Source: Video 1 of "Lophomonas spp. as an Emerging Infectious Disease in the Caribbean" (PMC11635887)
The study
The authors describe two elderly Caribbean patients with respiratory illness whose airway samples were examined by microscopy for flagellated protozoa (Lophomonas spp.). Such identifications are disputed, because ciliated bronchial epithelial cells can look similar. Shape, flagella or cilia, nucleus and movement are the features used to tell them apart.

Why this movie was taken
To record material from a respiratory specimen. If it is Video 1, the patient is a 71-year-old ventilated man and the specimen is a bronchiolar lavage. The view is a single light-microscopy panel with a pink background; no stain or fluorescent marker is stated. Frame interval, magnification and scale are not given. Many frames are repeats (about 452 distinct of 3364).

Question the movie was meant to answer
What do the cells or bodies in the specimen look like, and does any of them move, and if so how?

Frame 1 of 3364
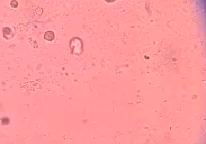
The system is the fluid of a ventilated patient's lower airway, washed out and, it seems, viewed as a wet preparation. Such lavage fluid normally carries shed epithelial cells, macrophages, neutrophils, mucus and bacteria. In the intact airway, ciliated cells beat hundreds of apical cilia, each driven by dynein sliding its microtubule doublets, to sweep mucus toward the throat. From other work, detached cells or tufts can keep beating for hours and so rotate or swim. Lophomonas also carries an apical tuft, but of longer flagella that beat less synchronously and often arise around an anterior nucleus. The movie therefore tests whether any body here moves, and whether tuft, nucleus and beat favour protist or host cell.

At the start the specimen is sparse and mostly acellular, with a few rounded bodies among fine granules and clumps that are probably mucus or cell debris. One compact, grainy sphere could be a leukocyte or a rounded epithelial cell. Next to it, a larger oval body has a thick rim, a pale interior and an apparent gap at one end, suggesting a vacuolated or emptied cell, or possibly a bubble. No cilia, flagella or clear nucleus can be resolved, and a single frame cannot show motility, so identity remains open.

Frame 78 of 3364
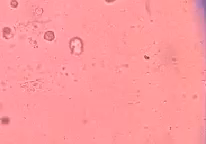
The lavage fluid shows no cell behaviour yet, because the picture itself is held. The grainy sphere, the oval body and even the finest granules keep exactly the same places, with none of the Brownian jitter that such small particles would show in free fluid. A total standstill of every particle size at once is not something mucus or adhesion to glass would produce so perfectly, so it says nothing about whether material is stuck or whether the fluid flows.

The interior and lower rim of the oval body look slightly different, but image compression could account for this, so it is not evidence of beating. Nor does the stillness show that the cells are dead, since no live motion is being displayed. Later displacement or rhythmic movement of a single body would be the sign of its own cilia or flagella. Host cell or protist remains undecided.

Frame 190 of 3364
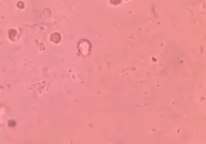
The airway cells and debris start to move only at the end of this interval, mostly as one field. Until then the picture is a paused clip, since a computer pointer passes over an otherwise unchanging field. The whole field then shifts together, the dark granules moving about as far as the rounded cells, which points to movement of the slide or camera rather than cilia or flagella.

The oval body is the one to watch: it shifts slightly more than its nearest neighbours, its interior projection disappears and its lower end changes outline. It may have turned a little, but focus and brightness changed at the same moment, so this short stretch cannot yet show beating. Another rounded cell keeps a dense mass to one side despite the refocus, probably an eccentric nucleus, an inclusion or an overlapping cell. No apical tuft is resolved, so host cell or protist stays open.

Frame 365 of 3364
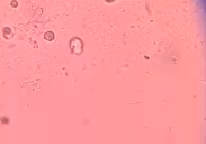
The large oval body now beats. The pale lobe at its lower end swings from side to side about once every 12 frames, roughly 13 times in this run, while its thick opposite rim barely moves. Its long axis rocks by about 25–30° and its centre nods with it. The sphere, ring-shaped body and granules do not share the rhythm, so slide or camera shake cannot cause it, and a steady current would not drive so regular an oscillation. Cilia or flagella at that end are the likely motor, although no filaments are resolved and the low picture rate could disguise a faster beat.

The oval also slides steadily away from the grainy sphere by a little over half its width, leaving behind the small granules beside its rim. This slower travel could be a gentle current or weak propulsion.

The dense mass on the neighbouring cell slides outward past its pale partner, suggesting two overlapping bodies parting. After a brief blank, both bodies are back near their starting arrangement, probably a replayed clip. Host cell or protist stays open.

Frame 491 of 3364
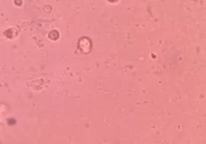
The oval body again rocks at its lower end while it slides away from the grainy sphere after a still stretch. The same lobe swings to and fro about five times with the same spacing. The slide repeats the earlier one from the same start, so this is probably the same event replayed rather than a second bout of activity.

The slide itself may need no motor. The faint ring-shaped body near the sphere gains ground in the same direction, covering most of the same distance, and it does not rock. Two dissimilar bodies moving in parallel, only one of them beating, favour a weak current that carries loose material past adherent debris.

As the oval moves off, a granule at its lower rim stays behind with the sphere, so the earlier "projection" was overlapping debris. The dense mass in the neighbouring cell swings outward and looks more angular, consistent with overlapping bodies parting. No single cilium or flagellum is resolved, so host cell or protist remains undecided.

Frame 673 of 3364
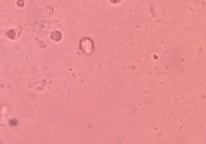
The lavage fluid probably carries loose bodies slowly past stuck debris, while the oval body beats on its own. As the oval slides away from the grainy sphere, the faint ring-shaped body and the blurred dark body far from both also gain ground in the same general direction, which fits a current better than three separate swimmers. Only the oval rocks: its lower lobe swings back and forth at an even rhythm, tilting the long axis one way and then the other without sustained turning. An active beat that goes on without hurrying the body along suggests a cell that is vigorous but not an effective swimmer.

The dense mass does not fit a uniform current. It swings outward, against the drift, until it lies largely outside its pale partner, which stays put. Two overlapping bodies parting now looks likelier than an eccentric nucleus.

All these bodies then return together to near their starting arrangement and the slide begins again, so this is probably another replay. The filaments behind the rocking are not resolved.

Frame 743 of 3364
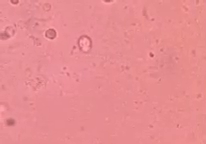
The oval body keeps two kinds of motion going at once: a rhythmic rocking at its lower end and a smooth slide away from the grainy sphere. The lobe swings about six times here, regularly enough that a molecular motor, most likely dynein in beating cilia or flagella, is the natural explanation. The slide is different in character. The gap widens at a nearly constant average rate with no burst or halt, while the ring-shaped body, which does not rock, almost keeps pace in the same direction. Such matched travel suits a weak current better than swimming, although the beat may add a little.

The granules by the oval's lower rim now stand clear of it, confirming that they were separate debris.

The dense mass becomes pointed where it crosses its pale partner, then slips past it and exposes more of a rounded outline, while the partner's far rim holds its place. Two overlapping bodies parting remains likeliest, and the point is probably where their outlines overlap, not a tuft. Cilia and flagella cannot yet be told apart.

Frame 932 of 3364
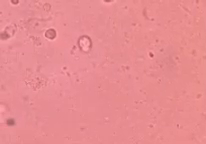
The oval body beats through the end of one run and again through the next, its lower lobe swinging at the same even spacing. The bodies meanwhile jump back to their starting arrangement and repeat the same paths, ending almost exactly as before, and even the dense mass repeats its irregular course. The restart of the whole field is therefore almost certainly replay, but the faster rocking within each run belongs to the oval alone and is genuine cell activity.

The paths refine the idea of drift. The ring-shaped body nearly keeps pace with the oval, while the blurred body lags somewhat in that direction and veers sideways. Bodies at different depths in a thin, sheared flow could move this unequally.

The dense mass begins rounded, lying within its pale partner's outline, then crosses its edge while the partner stays put against the sphere. That supports a separate body sliding off an adherent one. The rocking does not reveal its filaments, so host cell or protist remains open.

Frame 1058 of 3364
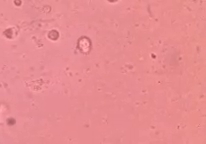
The fluid is probably still carrying loose material past stuck debris, and one new witness is not a cell. The granular clump below the grainy sphere shifts slowly in the oval body's direction over each run, by roughly a quarter of the oval's distance, while specks nearest the sphere hold their places and the small paired granules creep only slightly. Mucus or cell debris would not swim, so its drift favours a current that differs in speed from place to place.

The oval still rocks rhythmically about its lower end as it reaches its widest separation, and its long axis tilts one way and back with each swing. A free body in shear would turn slowly in one sense rather than swing to and fro, so this motion points to active beating. The bodies then jump back and the slide restarts, again probably replay. The dense mass begins rounded over its pale partner and looks pointed as it shifts outward, probably because the two outlines overlap. Host cell or protist remains undecided.

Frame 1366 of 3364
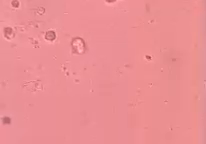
The fluid is probably moving differently in different layers, so a single gentle current is too simple. Over one run the oval body slides from the grainy sphere by more than half its width, and several small isolated granules beyond it travel the same way, one even farther than the oval. The debris nearest the sphere barely shifts. Such small, scattered particles are unlikely all to be swimmers, although some could be bacteria, so the travel looks passive.

A faint curved thread, perhaps mucus, moves obliquely the other way, much as the dense mass swings against the drift. Return flow at another depth could explain both.

The oval's rocking stands apart from all this. Its lower lobe keeps swinging about once every 12 frames, and no granule, thread or neighbouring cell shares that rhythm, so the beat comes from the oval itself. The bodies then jump back to their starting arrangement, again probably replay. No individual filament or clear nucleus is resolved, leaving host cell or protist open.

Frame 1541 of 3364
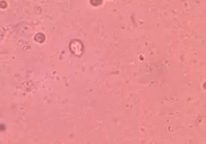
The fluid probably still carries the loose bodies along in layers, and a rounded cell now joins the material going the other way. Over this run the oval body slides from the grainy sphere by more than half its width, and the ring-shaped body gains almost the same ground. A far dark granule gains only about half as much, while the specks nearest the sphere hold their places. The partly visible rounded cell beyond the oval moves slightly against this drift, like the curved thread. Countercurrents or shear at different depths would explain such mixed speeds without each body swimming.

The oval's tilt does more than waver: its lower lobe swings to and fro about 14 times in this interval at a steady rhythm, carrying the long axis through about 30°. That end therefore probably bears beating cilia or flagella, too fine to be seen here.

The dense mass again slides outward from its stationary pale partner, looking angular, until the field shift carries it out of view. This may be the same run replayed, so host cell or protist stays open.

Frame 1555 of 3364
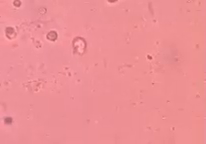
The fluid shows no new cell movement here: the oval body, faint ring-shaped body and blurred body are suddenly back at their starting positions, and the whole field shifts slightly. Bodies that drifted at different speeds and depths could hardly all reverse so exactly at once, so this is almost certainly another replay. The interval is too short to follow more than about one swing of the oval's lobe. The dense mass is again within its pale partner's outline, and debris again overlaps the oval's lower rim, recreating the apparent projection.

Comparing the end of the run with this start adds one clue. The far dark granule lies obliquely now but stood more upright then, so it probably turns as it drifts. This is a slow, one-way turn, as expected of a small passive particle in sheared flow. It differs in kind from the oval's repeated to-and-fro rocking, which such flow would not produce. No filaments are resolved, leaving host cell or protist open.

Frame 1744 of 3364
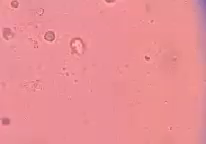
The oval body rocks on through one more run, its lower lobe swinging about 15 times, while the fluid probably carries it and the other loose bodies through the same slow, layered drift. The oval draws away from the grainy sphere, the ring-shaped body follows at a somewhat smaller gain, and the dense mass leaves its pale partner's outline. All then return abruptly to their starting arrangement, as expected of a replay rather than reversed flow.

The far dark granule makes the useful comparison. It turns by about 25° toward upright as it drifts less than half as far as the oval, then lies flatter when the arrangement resets. That slow turn in one sense fits a passive particle rotating in sheared flow, whereas the oval swings back and forth many times over the same path and so is probably driven from within.

The whole-field shifts are more likely camera motion, since the optical field's edge has now come into view. No filament or clear nucleus is resolved on the oval, so host cell or protist stays open.

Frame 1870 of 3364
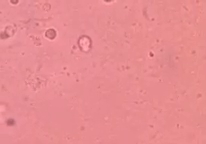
The oval body beats through one unbroken run with no reset this time, its lower lobe swinging about ten times at an even rhythm. Meanwhile it gains a little under half its width on the grainy sphere; the ring-shaped body gains slightly less and the far dark granule about half as much, again turning toward upright. That ranking matches earlier runs, so it is probably the same footage.

The useful test now is what the beat does to its surroundings. As the oval leaves, the granules once overlapping its lower rim stand beside it and nearly keep their place relative to the sphere, and they do not visibly jostle in time with its swings. This does not argue against beating, which the oval itself shows, but suggests that the granules are adherent or that the stirring is weak.

The dense mass again looks pointed as it slides outward, exposing its partner's full, round, pale outline. This supports two separate bodies rather than an eccentric nucleus. With no filaments resolved, host cell or protist stays open.

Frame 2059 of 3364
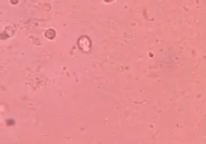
The oval body keeps rocking at its lower end as the fluid completes its slow drift and starts it again. It draws further from the grainy sphere, snaps back, then climbs to the same separation as before. The sphere, oval, far dark granule and dense mass now match the previous note's arrangement almost exactly, so the repeated runs should count as one observation: one drift of passive-looking character and, within it, one train of about 15 beats. The steady spacing of those beats is the notable part, because a coordinated set of cilia tends to hold a rhythm, whereas *Lophomonas* flagella are described as moving irregularly (PMC4077114).

The dense mass begins round, about the grainy sphere's size, covering most of its pale partner, so it could be a second small rounded cell. It then slides smoothly downward and outward by roughly half its width, turning angular only partway, as more of the partner's pale face is exposed. The point may therefore be an overlap effect. No cilia or flagella are resolved, leaving host cell or protist open.

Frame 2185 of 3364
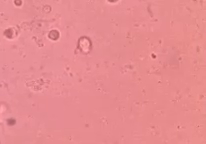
The oval body rocks both late in one run and, after another abrupt reset, early in the next, with the same spacing of swings. It pulls away from the grainy sphere at a similar gentle average rate in both parts; the ring-shaped body follows and the blurred body gains less, as expected of layered drift. This is still probably the same footage.

The reset clarifies the oval's rim. The granules keep their place relative to the sphere throughout; the oval simply overlaps them again on returning, so they are not an appendage it carries. What does belong to the oval is its unequal outline: a thick dark rim over most of the body opens at the lower end, where a bright lobe bulges and swings behind a softer, fainter edge. A fringe of cilia or flagella blurred by motion could look like this, though that is a guess. The interior also holds small grey patches, perhaps granules or vacuoles.

The dense mass restarts round within its pale partner's outline, then becomes wedge-shaped as a pale crescent widens. Host cell or protist stays open.

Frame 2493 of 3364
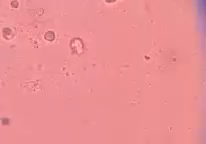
The lavage fluid most likely carries its bodies along in layers that differ in direction as well as speed. The oval body again slides from the grainy sphere by more than half its width, rocking all the while at its lower end. Meanwhile, a blurred small granule beyond the far dark granule travels mainly crosswise, slightly backward, and somewhat farther than the oval. The curved thread goes obliquely, about as much backward as sideways, so the two lie in the same general stream but do not share one course. A small granule between the blurred one and the dark one barely moves relative to the sphere.

The dense mass also heads backward and sideways as it leaves its pale partner, so this second stream could carry it without self-propulsion. None of these drifting bodies rocks as the oval does; the beat remains unique to it.

All now stand back at their starting arrangement, with debris overlapping the oval's rim, as in earlier replays. No individual cilium or flagellum is resolved, so host cell or protist stays open.

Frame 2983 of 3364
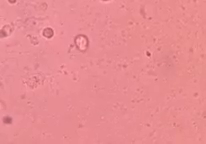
The fluid probably carries even its smallest particles at close to the oval body's pace, the strongest sign yet that the oval's travel is passive although the oval itself is beating. In open fluid beyond the far dark granule, a tiny upright rod gains about as much ground on the grainy sphere as the oval does, somewhat under half the oval's width, and a nearby speck gains slightly more. The rod could be a bacterium, but it neither darts nor tumbles. Bodies of very different size advancing together suit one current. Only the oval adds a rhythm of its own, its lower lobe swinging to and fro about once every 12 frames. The sequence reaches full separation, resets and repeats, again probably replay.

Many more fine granules are visible than at the reset frame, most likely detail lost there to compression rather than bacterial growth, so my early description of a sparse specimen was too strong. The oval's pale interior holds small grey patches and its bright lobe opens toward the rocking end, with no resolved filaments or clear nucleus. Host cell or protist stays open.

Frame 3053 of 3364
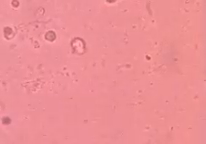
The oval body rocks through the last part of a run, swinging about five times as it edges away from the grainy sphere, and its long axis leans and recovers with each swing rather than leaning progressively. The fluid is probably still carrying the loose bodies in differently directed layers, for the curved thread, probably mucus, keeps moving obliquely sideways and backward while the oval goes forward. By now the dense mass has slipped off its pale partner toward the field's edge in much the same oblique direction. A rounded body and a thread are unlikely to swim alike, so passive carriage of the mass is the simpler reading.

Between the widest separation and the reset the oval gives back nearly two-thirds of its width, so my "half its width" understated the full run.

With the mass moved aside, the partner shows a pale interior with no distinct nucleus, perhaps a degenerating cell. All bodies then snap back, again probably replay. No filaments are resolved on the oval, so host cell or protist stays open.

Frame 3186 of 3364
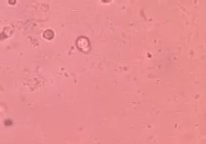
The oval body beats steadily through another unbroken run, its lower lobe swinging about ten times and rocking the long axis by about 30°. Its centre nods with each swing, so its advance on the grainy sphere, nearly half its width, is even only on average. The ring-shaped body gains slightly less and the far dark granule about half as much, neither of them rocking. This ranking again looks like the same footage, and the shared travel suits a current while the rocking needs a motor in the oval. The granules from its lower rim again stay behind with the sphere and are not visibly stirred, so they are probably adherent.

The curved thread closes on a nearby speck that almost holds its place relative to the sphere, so the thread itself moves past stuck debris. The dense mass takes a similar oblique path and shifts gradually even as its outline turns from round to pointed, which favours slow transport across its pale partner. The partner looks pale with a grainy rim, perhaps a degenerating cell. No cilia or flagella are resolved on the oval, so host cell or protist stays open.

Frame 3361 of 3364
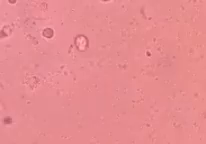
The oval body goes on rocking to the end of the footage, its lower lobe still swinging in the same rhythm as one drift finishes and, after an abrupt reset, the same run starts again. It first reaches its widest separation from the grainy sphere, then restarts close to it and regains about two-fifths of its width. The dense mass likewise begins round over its pale partner and ends angular at its edge, while the granules at the oval's lower rim stay behind with the sphere.

The footage is best read as one run, repeated, in which loose bodies drift passively and one of them, the oval, beats. A dead, emptied cell or a bubble would not rock so regularly on its own, so the oval is probably a living ciliated or flagellated cell. The regular rhythm leans toward a shed ciliated airway cell, whose cilia beat synchronously (PMC3996290), over *Lophomonas*, whose flagella are described as irregular (PMC4077114). That lean is weak, because no filaments, terminal bar or nucleus are resolved and the low picture rate could make a faster beat look slow and even.

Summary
One body in this lavage fluid, the oval, is active. The bright lobe at its lower end swings from side to side about once every 12 frames, some 15 times per run, rocking its long axis by about 25° while the opposite thick rim barely moves (for example frames 3067–3109). The rhythm is steady, is absent from every other body in the field, and is also visible in the companion, less magnified movie of the same field. Beating cilia or flagella at that end are the likely motor.

Around it, loose cells and debris drift past material stuck to the glass, probably in a thin, sheared layer of fluid. The picture is held until about frame 172, and again from about 367 to 421. The first run follows the first hold, and the same clip then repeats about every 188 frames, so later runs count as one event replayed. Within a run the oval slides from the grainy sphere by roughly two-thirds of its width (frames 1, 1541). The ring-shaped body gains about four-fifths as much and the far dark granule about half, while specks near the sphere stay put and paired granules creep slightly. A curved thread, a rounded cell and a dense mass move in other directions. Flow differing with depth would explain these paths.

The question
The movie answers it partly. The bodies are rounded, grainy or pale cells, probably including leukocytes or rounded epithelial cells, plus the oval. The oval's projection at frame 1 is overlapping debris, left behind as it moves off. Its thick rim nevertheless opens at the rocking end, where a fainter edge covers the bright lobe; a motion-blurred ciliary or flagellar fringe could look like this.

Two kinds of movement are present: slow drift shared with unlike particles, which looks passive, and rhythmic rocking that belongs to the oval alone and looks active. The oval is therefore probably a living ciliated or flagellated cell. Regular beating leans toward a shed ciliated airway cell, since rhythmic, synchronous cilia are described for these (PMC3996290) and irregular flagella for *Lophomonas* (PMC4077114). The lean is weak: no filaments, terminal bar or clear nucleus are resolved, so the identity stays open.

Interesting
1. The oval beats but barely outpaces inert neighbours, and some specks travel farther. A beating cell carried by flow could be scored as a swimming protist, a trap for diagnosis. I am confident of the rocking and the shared drift, less of the flow. Continuous high-speed recording in a sealed chamber with added beads would give the true beat rate, which the low picture rate here could alias, and show whether the beat propels the cell.

2. The oval is only about 1.3–1.6 times as large as the grainy sphere. If the sphere is a leukocyte, the oval would measure under about 20 µm, at or below the 20–60 µm reported for *Lophomonas* (PMC4077114). This is a guess without a scale bar. A stage micrometer, Papanicolaou or trichrome staining and electron microscopy of the same body, with *Lophomonas* PCR and sequencing, would separate the two.

3. The dense mass starts round over its pale partner, looks angular while crossing its edge, and in the companion movie ends round and almost clear of it. They are therefore probably two separate bodies at different depths; their identities are a guess. A focus series with nuclear and leukocyte stains would help.

